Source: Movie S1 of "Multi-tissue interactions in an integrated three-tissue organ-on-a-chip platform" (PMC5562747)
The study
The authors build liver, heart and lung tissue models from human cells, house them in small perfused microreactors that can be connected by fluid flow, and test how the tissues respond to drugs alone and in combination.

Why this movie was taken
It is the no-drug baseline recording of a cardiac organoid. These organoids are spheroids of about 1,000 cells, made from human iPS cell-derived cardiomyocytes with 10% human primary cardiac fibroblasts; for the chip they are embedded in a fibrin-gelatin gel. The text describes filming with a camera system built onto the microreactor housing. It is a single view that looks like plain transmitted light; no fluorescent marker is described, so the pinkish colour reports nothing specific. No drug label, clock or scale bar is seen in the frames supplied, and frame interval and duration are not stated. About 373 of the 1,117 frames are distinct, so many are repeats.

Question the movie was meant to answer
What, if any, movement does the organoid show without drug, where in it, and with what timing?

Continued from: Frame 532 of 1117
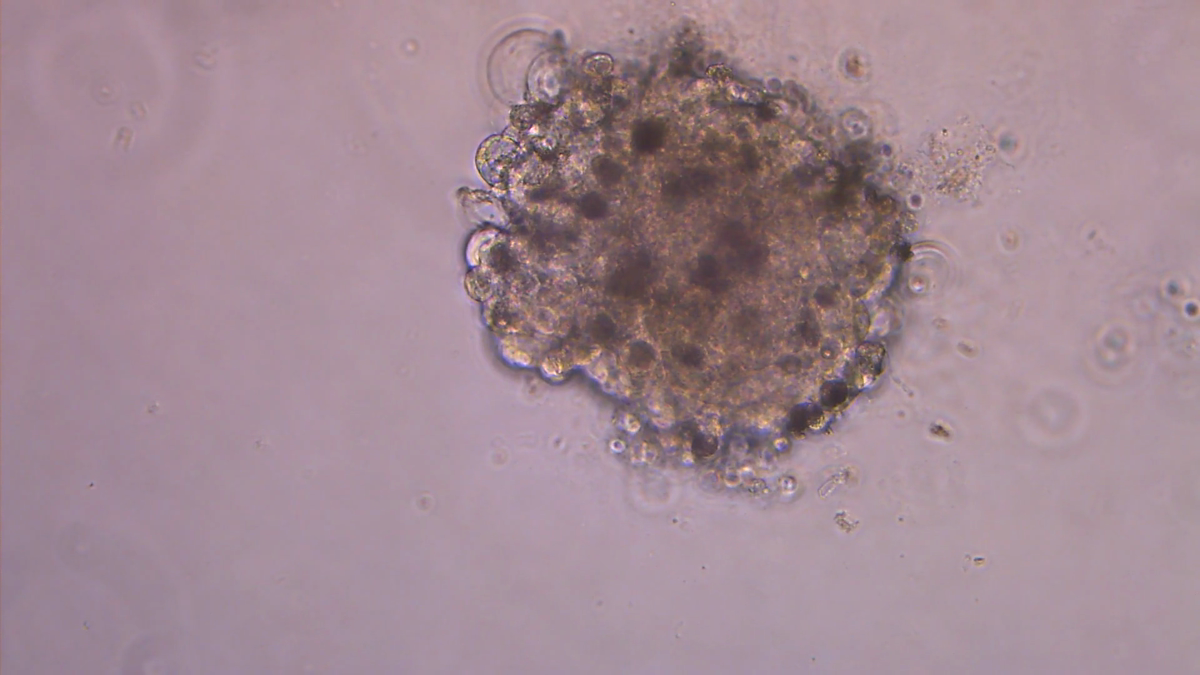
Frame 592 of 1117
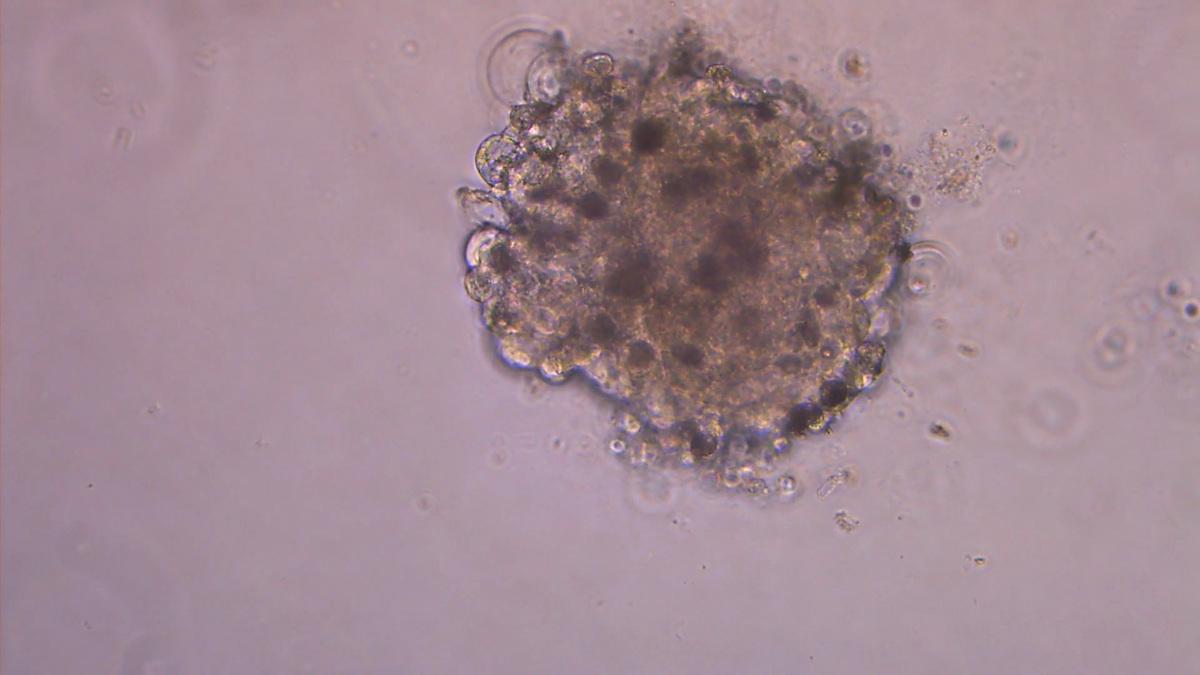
The organoid beats an eighth time, again on schedule, and returns to the same resting shape. The cardiomyocytes opposite the large blebs are relaxed through frame 552, have pulled the rim in by about 1.8% of the organoid's width at 562 while still shortening, and peak near 565. They are about halfway back at 572 and essentially at rest by 592. The cycle averages about 74 frames over seven intervals, varying by only a frame or two, which supports a steady, probably intrinsic pacemaker.

A curved cell boundary just inside the rim sharpens at 562 and lingers faintly at 572, when about half the inward displacement also remains. Inclusions near the rim move less than the rim itself. On the blebbed side, rounded cells along the far margin slide outward by about 1% and return with the beat; they are probably carried by the contraction opposite.

Similar stroke and full re-lengthening give no sign of fatigue, rising resting tension or spreading surface damage, as a drug-free baseline should show.

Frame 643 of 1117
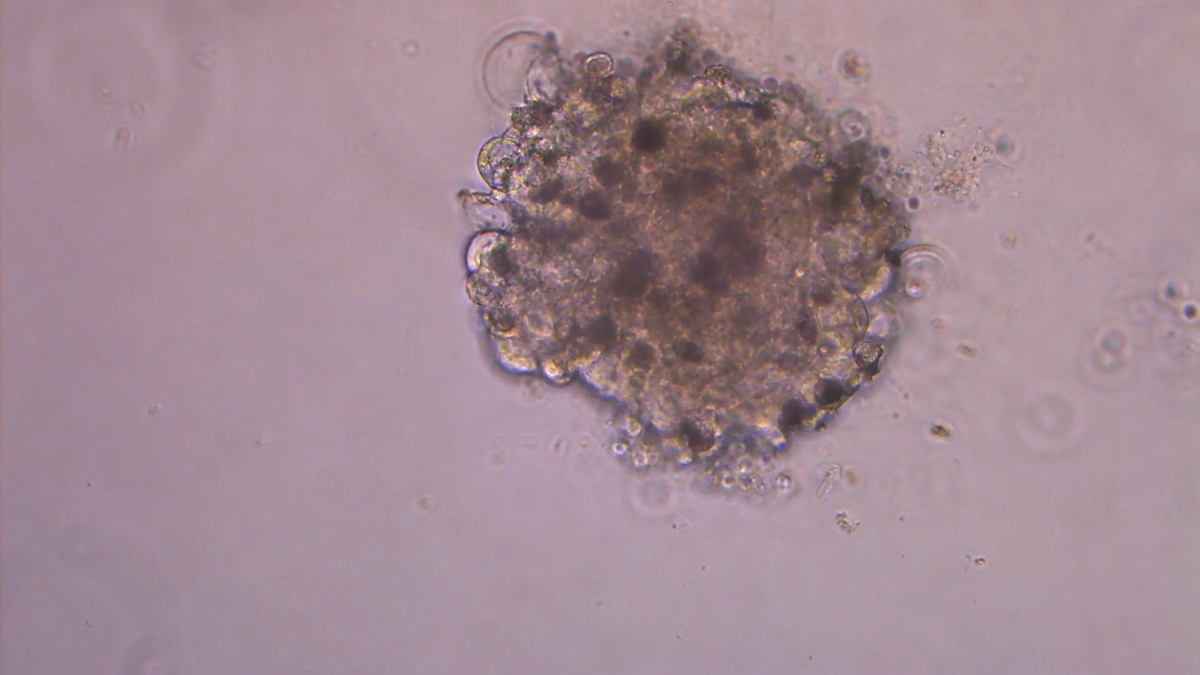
The organoid begins its ninth beat close to schedule, and this time the shortening is caught partway. The cardiomyocytes opposite the large blebs rest through frame 626, have pulled the rim in by about 1.3% of the organoid's width at 635, and peak near 641 at just over 2%, close to what 643 shows. The rise probably includes calcium release, the spread of excitation and myosin pulling against stretchy matrix. It slows as it nears the peak, as expected when load grows and calcium begins to fall.

The curved cell boundary inside the rim appears at 635 and is sharper at 643, so out-of-plane motion grows along with the pull. Inclusions in the core's blebbed half shift slightly toward the active side, while the largest bleb tips slightly outward. Further round, the blebbed side's margin moves outward by about 1%. This side is thus not still, though it is probably being dragged, pushed or tilted rather than contracting strongly itself. Relaxation has barely begun.

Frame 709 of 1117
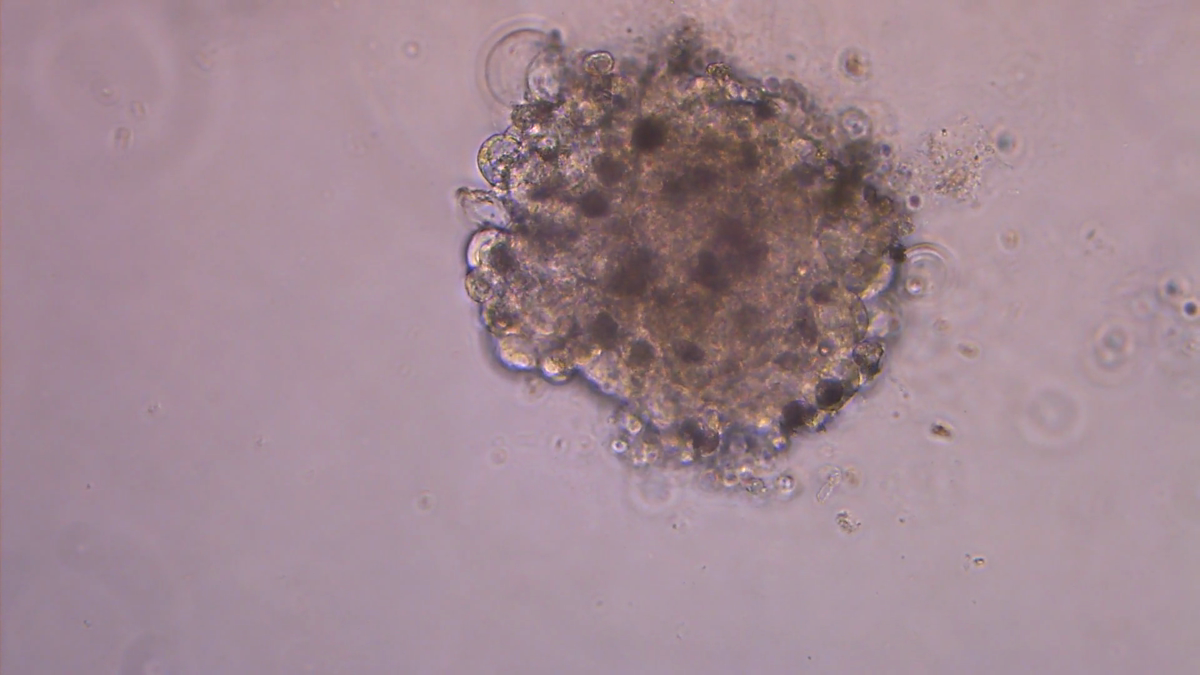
The organoid finishes its ninth beat, rests, and starts a tenth on schedule. The cardiomyocytes opposite the large blebs have let the rim most of the way out by frame 654, with about 0.4% of the organoid's width remaining. That halves by 665 and is gone by 698. This two-step recovery fits most cross-bridges releasing as calcium is cleared, followed by slower release of the last ones or elastic recoil of the matrix; transmitted light cannot separate these.

At frame 709 the same rim is drawn in by a little over half a full stroke, and the curved cell boundary inside it has reappeared, so the cells are still shortening. Frame 635 caught the ninth beat at a similar point, so comparing like phases gives a cycle of about 74 frames, further support for a steady intrinsic pacemaker. The blebbed side's far margin has begun its outward shift, and no extra beat is seen during the rest.

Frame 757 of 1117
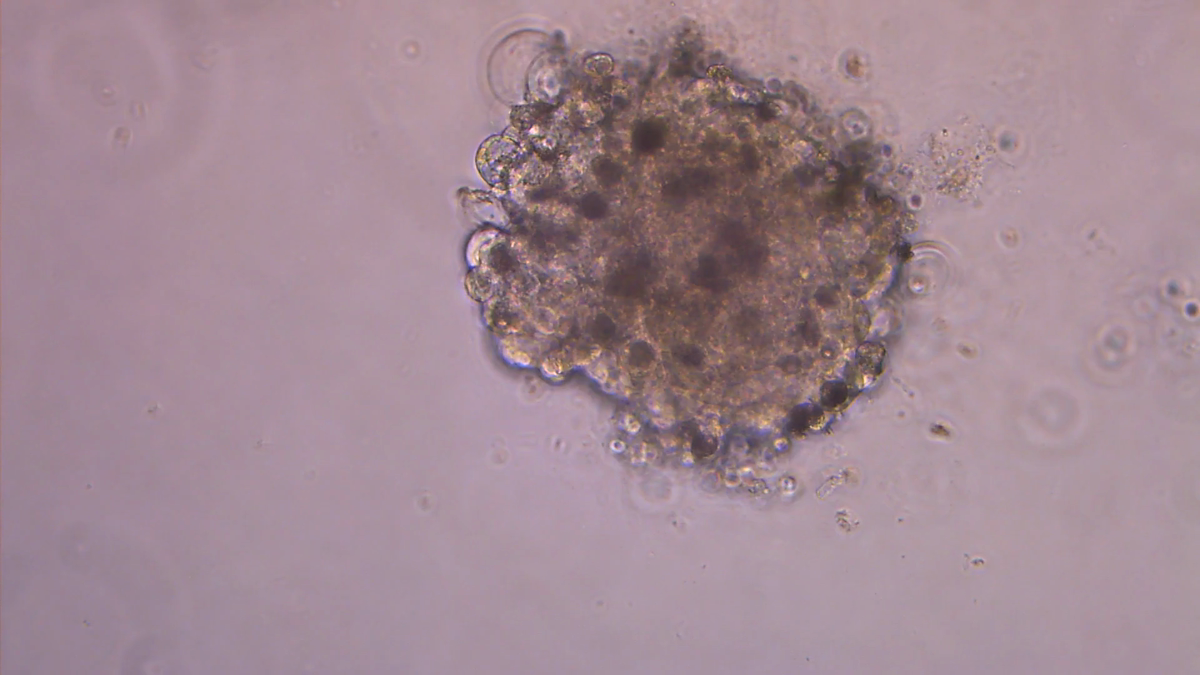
The organoid completes its tenth beat and returns to rest. The cardiomyocytes opposite the large blebs were still shortening at frame 709: they bring the rim in to just over 2% of the organoid's width near 715 and hold close to that at 717. Roughly three-quarters is undone by 725, a remainder of about 0.3% persists at 733, and it fades through 741 to almost nothing at 757.

The first part of the re-lengthening is nearly as brisk as the pull, but the tail makes the whole return about three times as long as the rise. The tail resembles the ninth beat's, and the curved cell boundary inside the rim stays visible at 725 and then fades. Lingering cross-bridges or slow matrix recoil could explain both.

The middle of the core barely shifts, while the blebbed side's far margin moves outward by about 1% and back. Peaks near 641 and 715 again give about 74 frames per cycle, and stroke is undiminished, as a steady drug-free pacemaker would predict.

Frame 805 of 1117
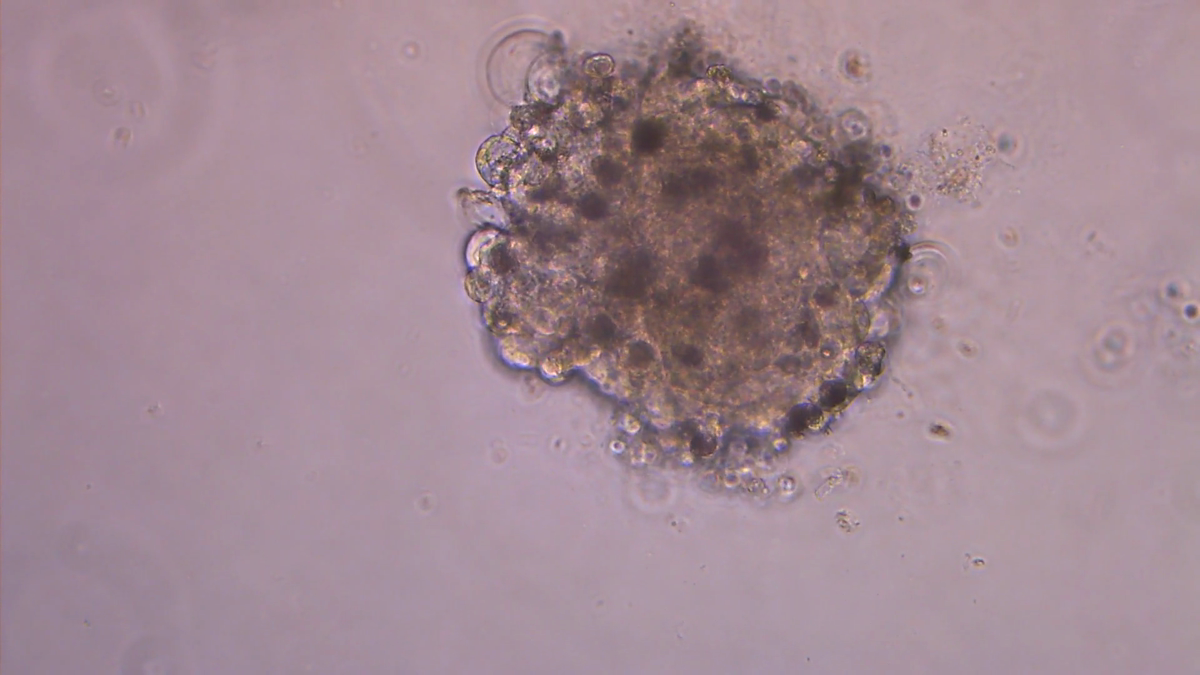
The organoid beats an eleventh time, again on schedule, and is mostly back at rest by frame 805. The cardiomyocytes opposite the large blebs stay relaxed from 757 through 781. By 789 they have drawn the rim in by just over 2% of the organoid's width, close to the peak, with the edge's dense bodies in by about 1.7%. About half of the rim's stroke is undone by 797 and five-sixths by 805, when slight displacement remains.

The whole visible pull therefore fits within about eight frames, consistent with well-coupled cells releasing calcium nearly together, whereas release takes two to three times as long. The leftover displacement again suggests late cross-bridge detachment or matrix recoil.

The middle of the core barely shifts and the blebbed side's far margin is again displaced outward, so the same region still drives the movement. The average of about 74 frames per cycle over ten intervals, with no extra beat seen during rest, points to a stable pacemaker, probably within the tissue, and no sign of fatigue.

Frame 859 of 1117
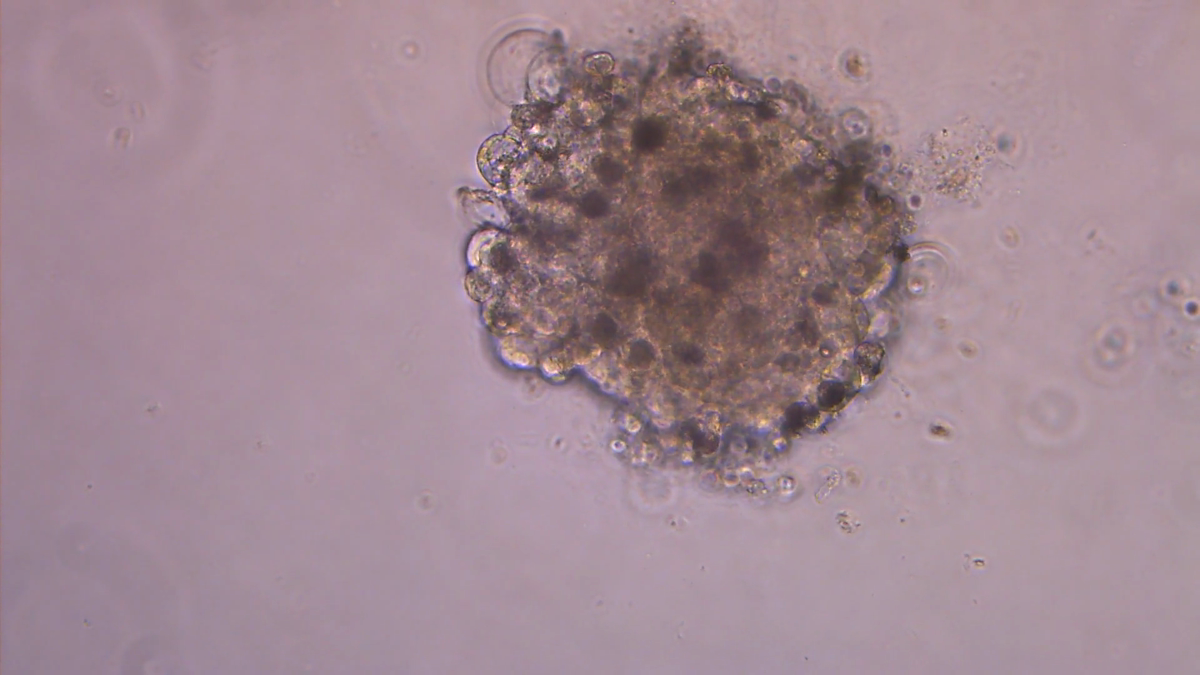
The organoid rests for most of this interval, then begins its twelfth beat on schedule. The displacement left from the eleventh is down to about 0.2% of the organoid's width by frame 814 and gone by 850. At 859 the cardiomyocytes opposite the large blebs have drawn the side rim in by about 0.7%, a third of a full stroke, and cell outlines just inside it look crisper, as in earlier beats.

The dense bodies along the edge are further on, at about half of their own stroke. Excitation may reach that edge slightly earlier, or it may carry less load. The tissue as a whole is in early shortening, with calcium just starting to engage myosin. Frames 635 and 709 caught earlier beats still rising; 859 comes 150 frames after 709, or two cycles of about 75.

The long rest between beats, about half the cycle, leaves time for calcium clearance and probably for pacemaker cells to drift back to threshold. The middle of the core hardly moves, and the blebbed side has barely begun to shift.

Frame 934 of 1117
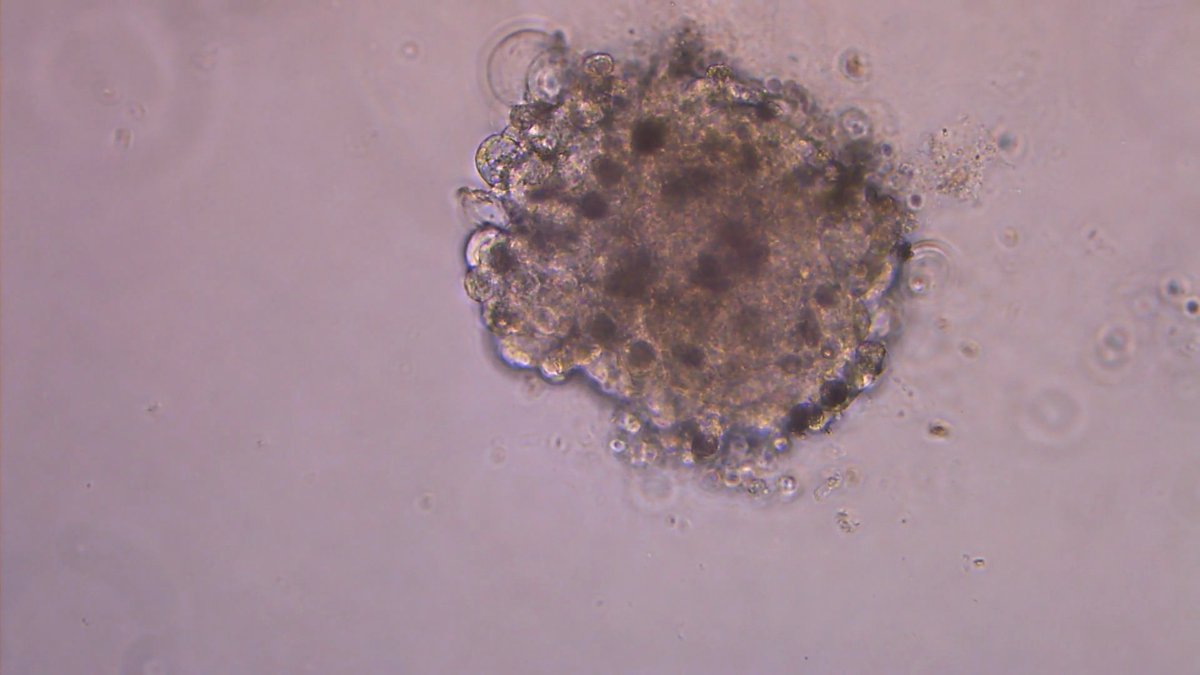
The organoid completes its twelfth beat and then rests, with a thirteenth on the point of starting. The cardiomyocytes opposite the large blebs bring the rim to its peak near frame 867, just over 2% of the organoid's width. By 871 they are already re-lengthening, with about 1.6% left and the curved cell boundary inside the rim still sharp. By 884 only about 0.3% remains, and from 897 to 933 the tissue settles into its resting shape.

At 871 the dense bodies along the edge are already further back in their stroke than the side rim, just as they were further forward at 859. Moving first and recovering first suggests that this edge is activated slightly earlier, although a lighter load or a shorter local twitch could also contribute. In related fibrin-embedded cardiac organoids, a beat can be seen to start at one place and spread to the opposite end (PMC5618030).

The last beat began near 858, so at about 75 frames per cycle the next is due now. The pacemaker shows no sign of slowing.

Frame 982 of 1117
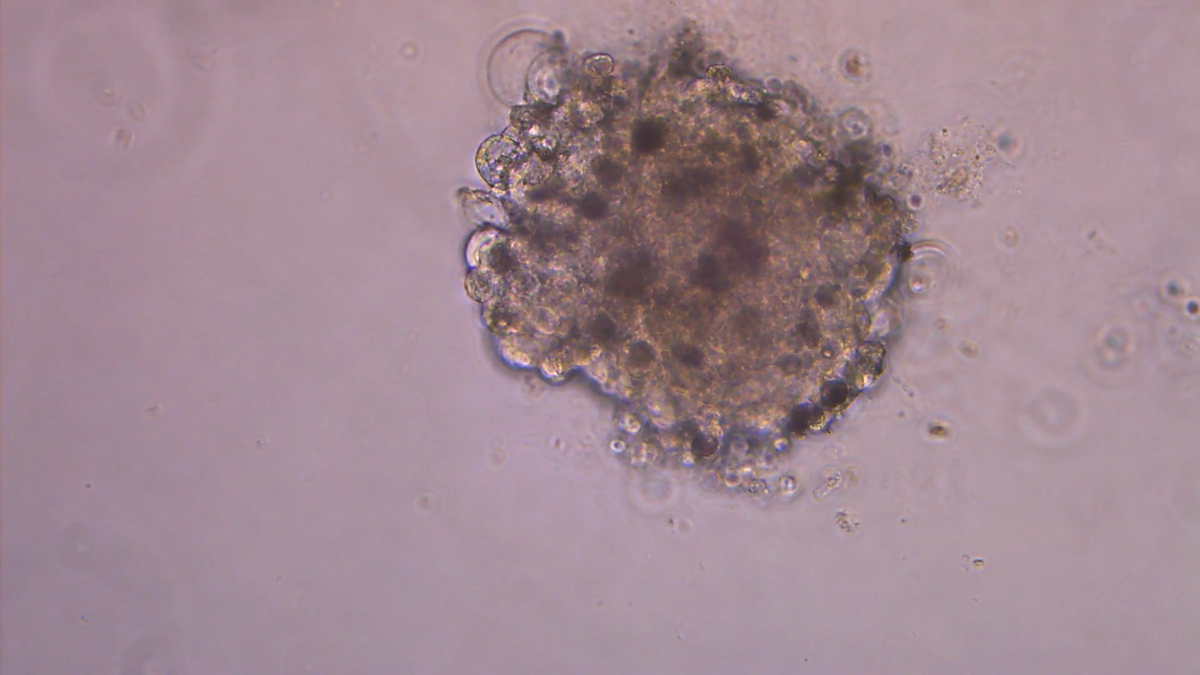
The organoid makes its thirteenth beat right on schedule. The cardiomyocytes opposite the large blebs are relaxed at frame 933 and have drawn the rim in by more than half a stroke at 935. They reach just over 2% of the organoid's width by 942. About two-thirds of that is undone by 950, when the curved cell boundary inside the rim still lingers; a small remainder at 958 fades through 982.

Inclusions just inside the rim move roughly half as far as the rim, and the core only slightly, so the gradient of pull is unchanged. The same coupled cells therefore probably still drive the motion.

The dense bodies along the edge again lead slightly: at 935 they have covered about three-quarters of their stroke, and by 950 they are closer to rest than the side rim. The order seen in the last beat is thus repeated, which makes chance unlikely but does not separate earlier activation from lighter load. The average, about 75 frames over twelve intervals, still supports steady pacing, and the undiminished stroke gives no sign of calcium handling or contractility failing.

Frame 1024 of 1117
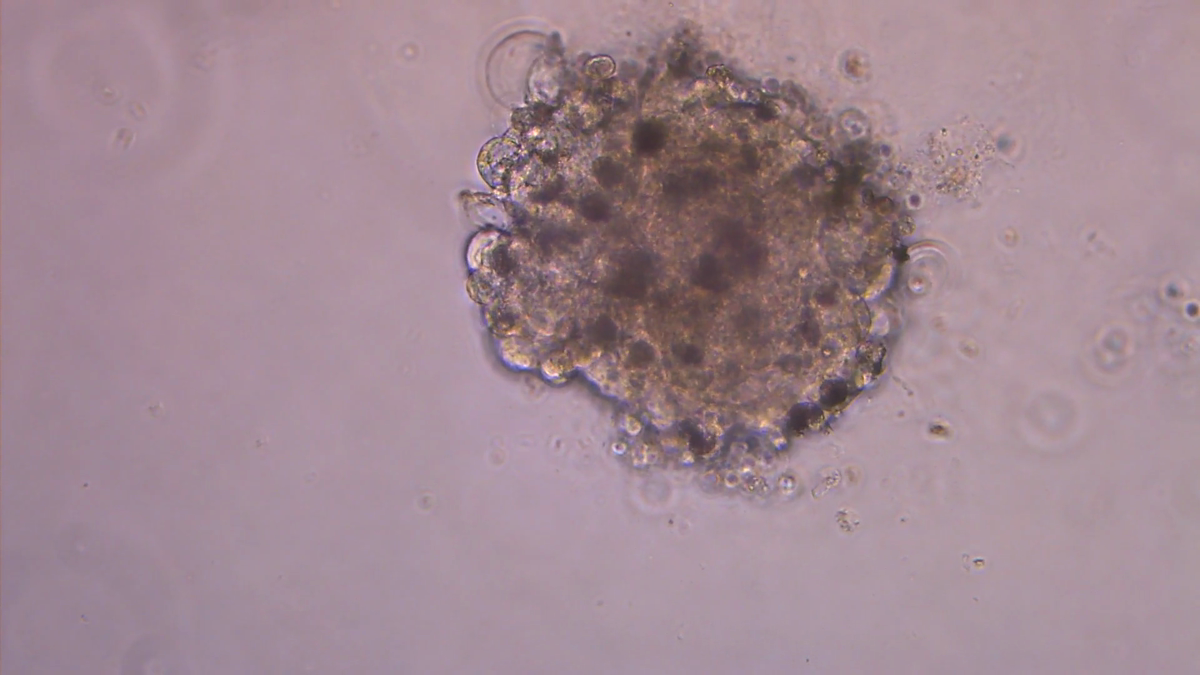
The organoid rests, then beats a fourteenth time on schedule. The cardiomyocytes opposite the large blebs stay relaxed until about frame 1007 and are already shortening at 1009. By 1017 they have pulled the rim in by just over 2% of the organoid's width. By 1024 roughly half of that is undone, so calcium clearance and cross-bridge release are probably well advanced but not complete. The curved cell boundary inside the rim appears at 1017 and persists at 1024, again tracking the incomplete relaxation.

At 1017 the edge's dense bodies are in by about half to three-quarters as much as the side rim; by 1024 they have mostly returned, once more ahead of the rim. The middle of the core barely shifts. On the blebbed side, cells near the large blebs are still about 0.6% from rest at 1024, shifted mostly along the margin and slightly inward. They lag the active rim, as cells would that are dragged or excited last. The margin farther from the largest bleb is displaced outward.

Comparable contracted frames at 942 and 1017 are 75 apart. Together with the full stroke, this supports a stable, probably intrinsic pacemaker late in the recording.

